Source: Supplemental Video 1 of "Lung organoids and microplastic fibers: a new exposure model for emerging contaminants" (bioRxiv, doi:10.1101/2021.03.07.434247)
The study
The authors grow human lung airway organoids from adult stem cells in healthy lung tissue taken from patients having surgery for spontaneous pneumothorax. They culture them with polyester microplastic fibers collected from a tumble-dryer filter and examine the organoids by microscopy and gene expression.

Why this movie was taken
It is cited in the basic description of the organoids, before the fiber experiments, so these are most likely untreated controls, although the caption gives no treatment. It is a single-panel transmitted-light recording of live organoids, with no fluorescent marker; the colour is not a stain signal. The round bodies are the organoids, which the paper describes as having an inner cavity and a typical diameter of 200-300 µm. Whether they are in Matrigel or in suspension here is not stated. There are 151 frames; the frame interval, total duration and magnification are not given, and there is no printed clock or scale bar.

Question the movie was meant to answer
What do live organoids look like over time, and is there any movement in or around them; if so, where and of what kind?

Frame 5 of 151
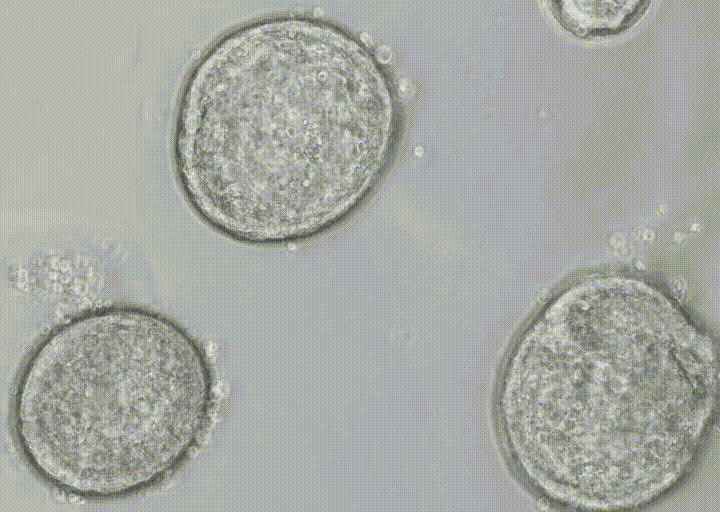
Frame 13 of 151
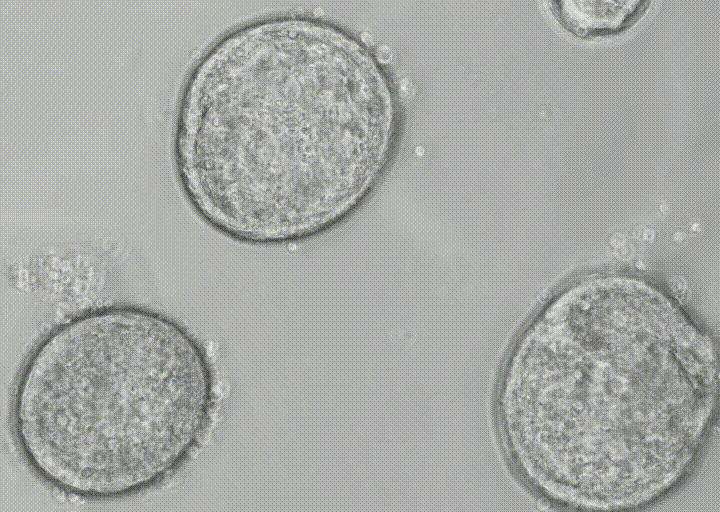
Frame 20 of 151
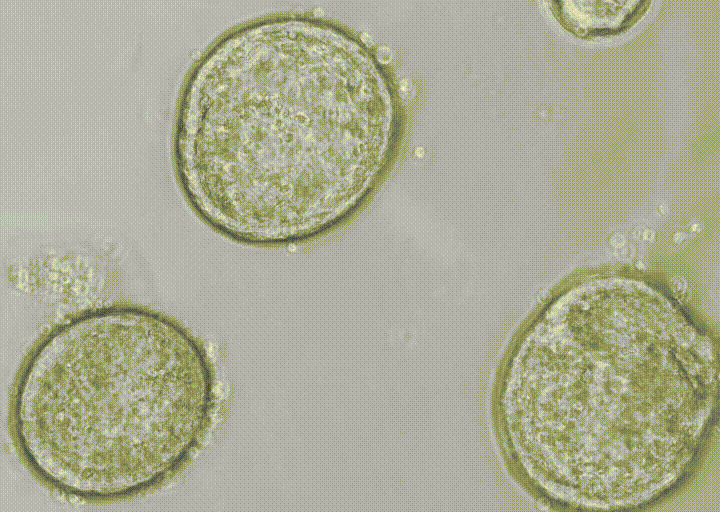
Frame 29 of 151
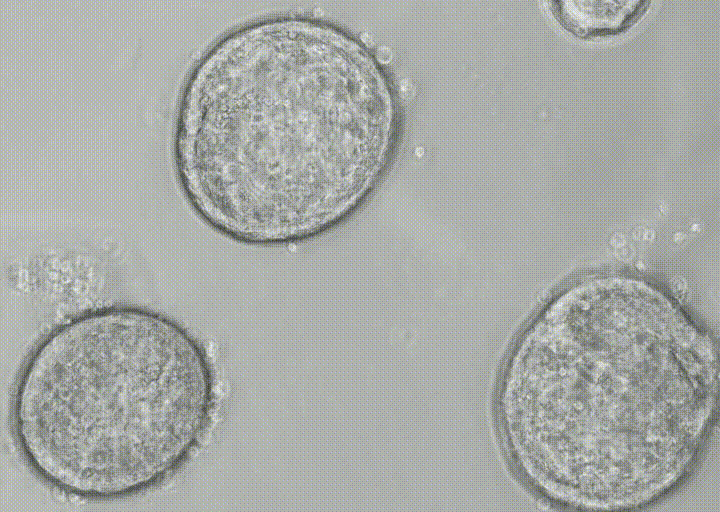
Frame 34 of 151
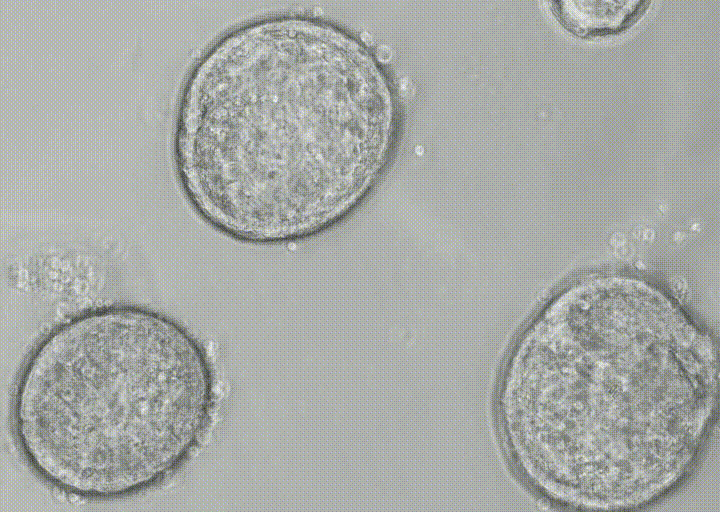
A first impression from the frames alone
Luminal contents rotate like a solid body and return in the same arrangement after each turn. Seen: the main cluster, a trailing row of three bodies and a second group on the opposite side recur at the same places about 70 frames apart (for example frames 34 and 102-103, and frames 4, 74 and 145-147), while the wall and crease stay fixed. Known: suspended particles at different radii in a sheared fluid move out of step, so their arrangement should be lost. Inference: the contents are one cohesive body, possibly mucus-bound shed cells. The background describes only an inner cavity, not a coherent rotor inside it. A spinning plug could give a label-free readout of ciliary drive and mucus cohesion before and after fiber exposure.

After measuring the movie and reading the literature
Contents of one lung organoid spin nearly together
In one of three largely visible lung organoids, a ball of debris spins inside a still wall and comes back to a similar arrangement after each turn, so its parts turn almost in step; what drives it and whether mucus holds it together were not tested.

The direct test of the claim, angular speed of single bodies against radius, did not work on this compressed film. What stands is indirect: when each part of the picture comes back. Cause and cohesion were not testable here.

One of three largely visible lung organoids holds a round mass that spins inside a motionless wall. The first reader said its contents return in the same arrangement after each turn. The pixels confirm a return. The sharp, off-centre disc, 123 px across, resembles itself again after 69-70 frames and, less strongly, after about 142; wall, background and the two neighbours do not, so the file is not looped. The return time is nearly the same from centre to edge, 70.1 to 68.9 frames. Forty-one per cent of detected spots find a partner within 4 px a turn later, against 48% in the next frame and 10% at unrelated lags. Artificial shear of 10-20 degrees per turn weakens the match.

Several results limit this. The inner part lags the outer by about 1.5%, so the turn is nearly, not perfectly, rigid. The match varies from about 0.6 early to 0.1-0.25 late, so the arrangement may loosen. Flat in-plane rotation predicts later frames poorly; a sphere on a tilted axis does better, but recovers too slow a speed. Frame hiccups near 40 and 75 add uncertainty.

The authors already say that the cavity rotates in this video and link it to cilia on the inner surface, reported in fixed organoids. No cilia are visible in the movie and there is no clock, so ciliary drive is likely but inferred.

The inference of one cohesive, perhaps mucus-bound body exceeds the evidence. Ordinary viscous liquid in a sphere can also turn rigidly when its wall drives it round, keeping free bodies in place relative to each other. The uniform period up to the edge leans towards cohesion without proving it. A mucolytic test needs care, since the medium already contains 1.25 mM N-acetylcysteine. Beads near the edge, or stopping the cilia, would separate the two.

The general behaviour is known: healthy airway organoids show directional mucosal spin, absent in primary ciliary dyskinesia (PMC8647008), which covers much of the proposed readout. What I did not find in print is the measured return with nearly one period across the mass. From one organoid, this is a modest quantitative addition.

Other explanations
1. Free bodies carried by a liquid that turns rigidly. For: follows from a simple swirling wall drive; the 1.5% inner lag and the uneven match fit slight shear. Against: patchy cilia should distort flow near the edge, where the period stays uniform. About 40%; untested, needs edge beads or a stopped drive.
2. An inner ball or shell of living cells turning inside, including slow collective migration. For: the better-fitting tilted model is itself a shell; the missing time scale excludes nothing. Against: outer wall texture hardly changes; the authors link the motion to cilia. About 10%.
3. Looped video: excluded, other regions lack the period.
4. Strong differential rotation: excluded only above about 10-20 degrees of shear per turn.
5. Compression or frame-grab faults: present, but cannot make a return limited to one disc; they could make the small inner-outer trend.

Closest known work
Nearest, passages read: PMC8647008. Healthy human airway organoids showed "directional mucosal spin" in 4 h recordings, attributed to coordinated ciliary beating; no mucosal swirl in four of four primary ciliary dyskinesia patients. Same: cilia-driven luminal spin as a label-free readout. Left as new: a measured return of the arrangement with nearly one period across the mass, in one organoid; the passages read give no radius profile or rigidity.
PMC4720023 (passages read): spheroids with beating luminal cilia and trapped mucoid secretion; flow inside called difficult to measure; no rotor.
PMC9210797 (passages read): Dnah9 organoids, beat frequency only.
PMC10127040 (passages read): beating cilia in airway organoids; no rotation found.
PMC13598651 (passages read): luminal particle-tracking microrheology in gastric organoids; no ciliary rotor.
PMC5799192 (abstract opening only): mucus swirls on flat bronchial cultures.
PMC11383604 (abstract opening only): normal airway mucus a viscoelastic liquid, IL-13 mucus solid-like.

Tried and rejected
Ring-by-ring angular speed from short lags failed: codec copies, static residue and out-of-plane motion pulled it towards zero or -2.5 degrees per frame. Automatic centre search gave a poor centre. Following the darkest cluster jumped between bodies. Ensemble flow mapping gave direction but underestimated speed: linear fit about 0.034 rad, 2 degrees, per frame, R2 0.53-0.63. Tilted-shell fits did not recover the full speed. Tile search in the other organoids gave weak lower-right returns near 46-48 frames and mixed lower-left lags, several near the end of the search range. One literature search was refused at the limit.

